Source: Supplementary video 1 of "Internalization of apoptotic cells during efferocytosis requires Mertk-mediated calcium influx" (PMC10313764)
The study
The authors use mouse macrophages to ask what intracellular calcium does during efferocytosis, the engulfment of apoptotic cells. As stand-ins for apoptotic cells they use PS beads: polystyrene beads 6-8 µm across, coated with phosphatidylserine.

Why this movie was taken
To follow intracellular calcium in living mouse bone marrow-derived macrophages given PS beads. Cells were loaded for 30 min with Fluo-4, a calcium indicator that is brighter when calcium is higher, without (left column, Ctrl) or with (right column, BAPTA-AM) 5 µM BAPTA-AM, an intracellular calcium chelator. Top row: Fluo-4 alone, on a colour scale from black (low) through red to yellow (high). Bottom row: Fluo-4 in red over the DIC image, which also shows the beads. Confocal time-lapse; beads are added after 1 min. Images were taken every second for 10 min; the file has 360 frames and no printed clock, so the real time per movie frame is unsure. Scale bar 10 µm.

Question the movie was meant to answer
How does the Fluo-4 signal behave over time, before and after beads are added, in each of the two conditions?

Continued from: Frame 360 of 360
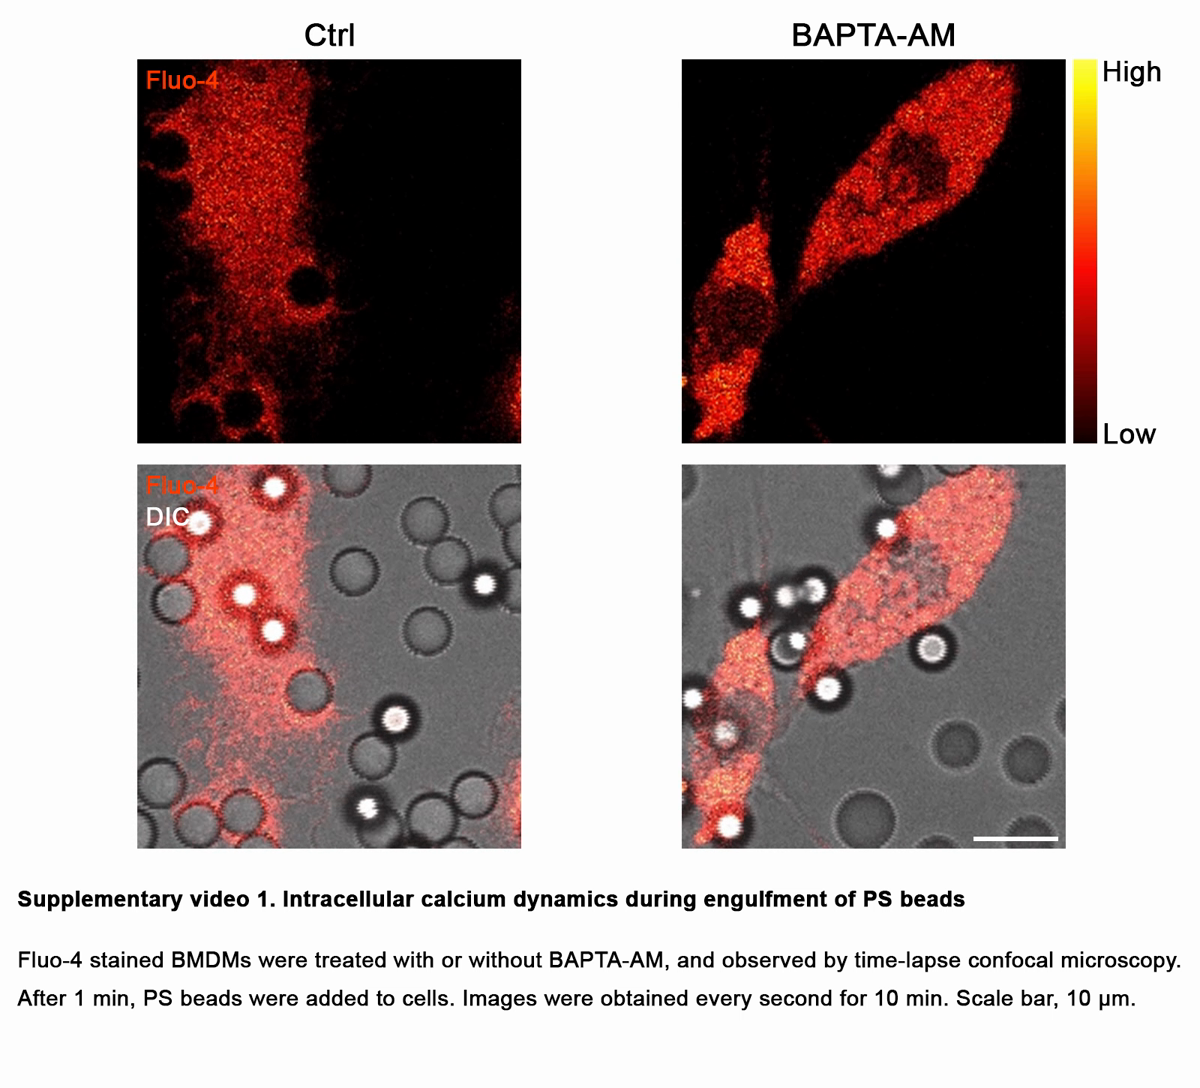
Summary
Macrophages hold cytosolic calcium low. In other work, apoptotic cells release ER calcium through Mertk, PLCγ1 and IP3 receptors and open Orai1-STIM1 entry, partly by way of phosphatidylserine; binding without engulfment is enough to bring Orai1 and STIM1 together [PMC8534458]. If 360 frames span 10 min (about 1.7 s each), beads appear before the stated 1 min, so the times here are approximate.

A bead reaches the control cell by about frame 23 (0.6 min). Fluo-4 then rises through the whole cell, starting around frames 28-40, steepest near frame 52 (1.4 min) and peaking around 84-93 (2.3-2.6 min), before a slow decline, probably as pumps overtake release or entry. Just after the frayed-end bead settles, the cell draws it about 2 µm inward, and a cup-like notch forms there between about 95 and 119 (2.6-3.3 min). Cups follow at the waist by 233 (6.5 min) and at the broad end by 278 (7.7 min). Beads leave dark hollows in the Fluo-4-filled cytoplasm, but none is demonstrably sealed. BAPTA-loaded cells collect beads without forming clear cups.

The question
The movie answers it for these few cells. Before beads, the control is low, with no spike or wave. After a bead lands, displayed Fluo-4 climbs to about 2.3 times its starting level across the brightest part of the cell (about 3 times near the first bead), then falls to about 1.4 times by the end. All parts of the cell rise together, with no front spreading from the bead. The BAPTA-loaded cells brighten by about 1.3 and 1.5 times over frames 1-40, then stay within about 4% to the end despite lasting bead contact. That early drift comes as the larger cell's margin sharpens, so it is probably a focus shift. From frame 40 to its peak the control still gains about 60%, while the BAPTA cells do not change and a settled bead beside the control keeps a constant rim, so focus does not explain the response. The steady BAPTA signal also argues against bleaching as the cause of the control's decline. The contrast fits buffering, but one main control cell, two BAPTA cells, different bead contacts and a non-ratiometric dye leave cause unproven.

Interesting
First, calcium rises before any cup is visible, and cups then form and multiply while it falls, without retriggering. An early rise set off by binding might prime engulfment rather than power each cup. The order is clear in one cell; the meaning is a guess. Adding a fast-acting chelator before and after the peak, with a ratiometric indicator and an actin reporter, would test it.

Second, BAPTA-loaded cells keep beads at their margins for long periods without visible wrapping, suggesting a slowed step after binding. Phagocytes without extracellular calcium likewise bind apoptotic cells but engulf few [PMC8534458]. The effect may be delay rather than block: in this paper's Rac1 movie of J774A.1 cells, the BAPTA-treated cell appears to take its marked bead in, but later than the control. Confidence is low to moderate, because many beads here sit high and off-plane cups would be missed. Longer three-dimensional imaging with inside-outside bead staining would separate binding from uptake.

Third, the control cell's broad end widens and its thin side process is gone by frame 233, while the larger BAPTA cell largely keeps its outline. Calcium may support spreading, or membrane may be redistributed toward targets. The shape change is clear, its cause is not. Membrane-labelled cells with plain beads or no beads would test it.

